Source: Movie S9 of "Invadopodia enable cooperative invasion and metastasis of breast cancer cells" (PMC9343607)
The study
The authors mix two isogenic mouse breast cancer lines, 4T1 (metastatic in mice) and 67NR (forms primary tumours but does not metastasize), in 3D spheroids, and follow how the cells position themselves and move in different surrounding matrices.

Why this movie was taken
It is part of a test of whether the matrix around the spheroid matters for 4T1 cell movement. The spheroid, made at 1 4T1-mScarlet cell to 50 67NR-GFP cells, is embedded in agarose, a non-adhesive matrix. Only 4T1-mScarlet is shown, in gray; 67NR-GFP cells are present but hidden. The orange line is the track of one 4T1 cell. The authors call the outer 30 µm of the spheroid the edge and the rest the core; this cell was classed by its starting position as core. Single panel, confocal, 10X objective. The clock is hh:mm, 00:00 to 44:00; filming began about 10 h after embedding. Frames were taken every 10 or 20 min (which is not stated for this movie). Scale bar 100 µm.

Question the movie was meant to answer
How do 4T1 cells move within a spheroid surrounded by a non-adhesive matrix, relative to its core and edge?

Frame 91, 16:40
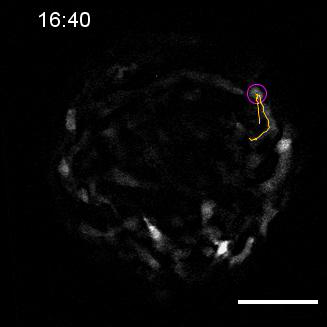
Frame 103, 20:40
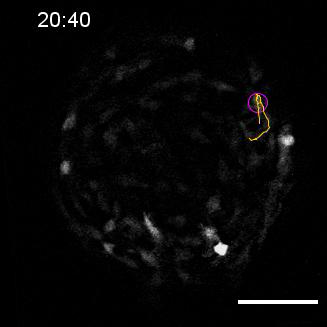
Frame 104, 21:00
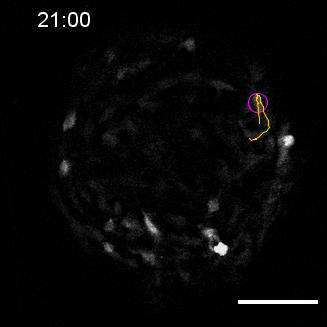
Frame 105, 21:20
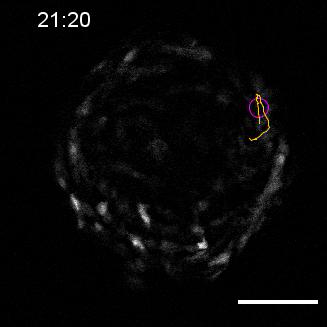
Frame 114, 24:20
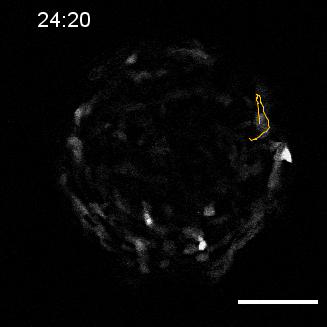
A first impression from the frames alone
The spheroid turns in its agarose pocket at 21:20, and the tracked cell's inward leg begins in that interval. Seen: between 21:00 and 21:20 rim cells shift together in one rotational sense by about 15-30 µm, and new rim arcs appear. The track marker then moves back in nearly straight, even steps, mostly with no distinct mScarlet body inside it, and stops at 22:20. The notes record a jump in a second agarose spheroid in the same clock interval. Inference: the sample was disturbed, agarose gave the spheroid no anchorage, and the track was partly interpolated. The apparent edge-to-core return could therefore be carriage plus a change of focal plane. Raw 4T1 tracks in agarose may overstate exchange between core and edge compared with an adhesive matrix that holds the spheroid still.

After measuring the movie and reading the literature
Tracked cell's inward return coincides with imaging disturbance
In the one track offered as a tumour cell reaching the spheroid edge and leaving it again, the inward leg starts exactly when the whole spheroid jumps in a single frame, so that leg may be largely passive displacement filled in by interpolation rather than crawling.

Movie S9 is cited for a 4T1 cell that reaches the edge of a spheroid in agarose and then leaves it, which the authors did not see in collagen. The leaving leg of this one track is in doubt.

Limits first. The 67NR channel, z-stacks and acquisition log are unavailable, so neighbours and cause cannot be checked directly. One measurement speaks against simple carriage: the cell's later position was not bright at once but brightened over about four frames, partly under the track overlay.

Between 21:00 and 21:20 the whole spheroid changes in one frame. Correlation falls from about 0.94 to 0.61, the lowest in the movie. Cells move clockwise in 8 of 8 rim sectors and slightly inward. The best fit is a 9.5-degree turn with 7% apparent shrinkage; there is no comparable rotation in the hours before or after. This is a step, not a spinning spheroid.

The step is probably instrumental. Empty background rises at that frame and stays raised. The other agarose spheroid, shown in both S7 and S8, does the same and turns the same way by 3.7 degrees: 2 of 2 agarose spheroids. A restarted recording is the simplest cause but is inferred. Unequal angles argue against one turn of the dish; individual slipping is plausible. That agarose's lack of adhesion allowed it is untested, because the two collagen movies may never have been disturbed. A hidden gap of hours also remains possible.

The track breaks there too. The cell's old site empties within one frame, while the marker glides in near-even steps and stops at 22:20. The Methods say gaps were filled by linear interpolation. A transform fitted with the cell's neighbourhood left out lands 6 micrometres from the track end, out of a 27-micrometre leg. It does so only when apparent shrinkage is allowed; without it the prediction is about 22 micrometres off. I put displacement, not crawling, as the main cause of this leg at about 70%; slow crawling, or a different cell coming into plane, remain.

It does not follow that the paper's agarose conclusion fails. Figure 4d pools many cells, I could not count affected tracks in S8, and whether this cell crossed the 30-micrometre line was too noisy to measure. The size and direction of any bias are unknown. Tracks spanning the break should be cut or registered and the measures recomputed.

The passages and figures examined, including Fig. 4 and Fig. S6, do not mention the jump. Displacement of embedded spheroids by handling is a recognised problem (PMC12859480). This is an artefact that weakens one illustrative track, not new biology.

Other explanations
For how the cell's inward leg arose: 
1. The same cell crawled inward (paper's reading), about 15%. For: landing-site intensity rises gradually over 105-109; a scale-free fit does not predict the landing. Against: old site empties in one frame; spheroid-wide jump; no further inward motion in 108-115. 
2. A different cell came into plane and the track was joined to it, about 15%. For: brightening in place over 106-109, no clear body at 105. Against: it lies where the transform predicts; not otherwise testable. 
For the form of the jump (given a disturbance): 
3. Individual slip or tilt in agarose, about 50%. For: 9.5 against 3.65 deg. Against: no view of the gel. 
4. One common turn of dish or scan field, about 15%. For: same sense, same interval. Against: angles differ by about 6 deg; precision limited by plane change. 
5. Hidden time gap with real collective rotation, about 25%. For: residual NCC 0.79 in S9 equals about 12 frames (4 h) of ordinary change; S7 0.86 about 6 frames (2 h). Against: near-zero or slightly opposite rotation before and after. 
6. Plane change with no rotation, about 5%; profile peaks near 10 deg (0.79 against 0.48 at 0). 
7. Compression glitch, under 2%; change persists.

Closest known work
Nearest opened: PMC12859480 (passages), TRACE-QC: medium changes, matrix or insert detachment and well rotation displace embedded spheroids and can confound longitudinal imaging. Same: disturbance shifts embedded spheroids. Differs: identity of spheroids in collagen across days, not cell tracks inside a spheroid. What is left is only the specific instance: this break in S7-S9 and its coincidence with one illustrative track. 
PMC10875056 (passages opened): MCF7 spheroids in collagen against agarose; cells do not adhere to agarose; returned passages do not treat rotation. 
PMC11355451 (abstract only): stage relocation drift and frame alignment. 
PMC9943890 (abstract only): real collective rotation of epithelial colonies on a surface.

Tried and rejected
Ongoing slow rotation (near zero in S9, slightly opposite in S7). Fit without scale (NCC 0.56-0.61, landing 17-18 px off). First registration run stuck at scale 1.0 because of tiny initial steps, replaced by a check. S7 circle matching gave 1.9 deg, lower than the image fit; detection was capped at 51 circles and linking ambiguous. Outline depth too noisy (neighbouring 5-deg angles differ by up to tens of um) to say whether the cell left the 30-um edge zone. Automated S8 marker detection failed, so no count of S8 tracks affected is given.

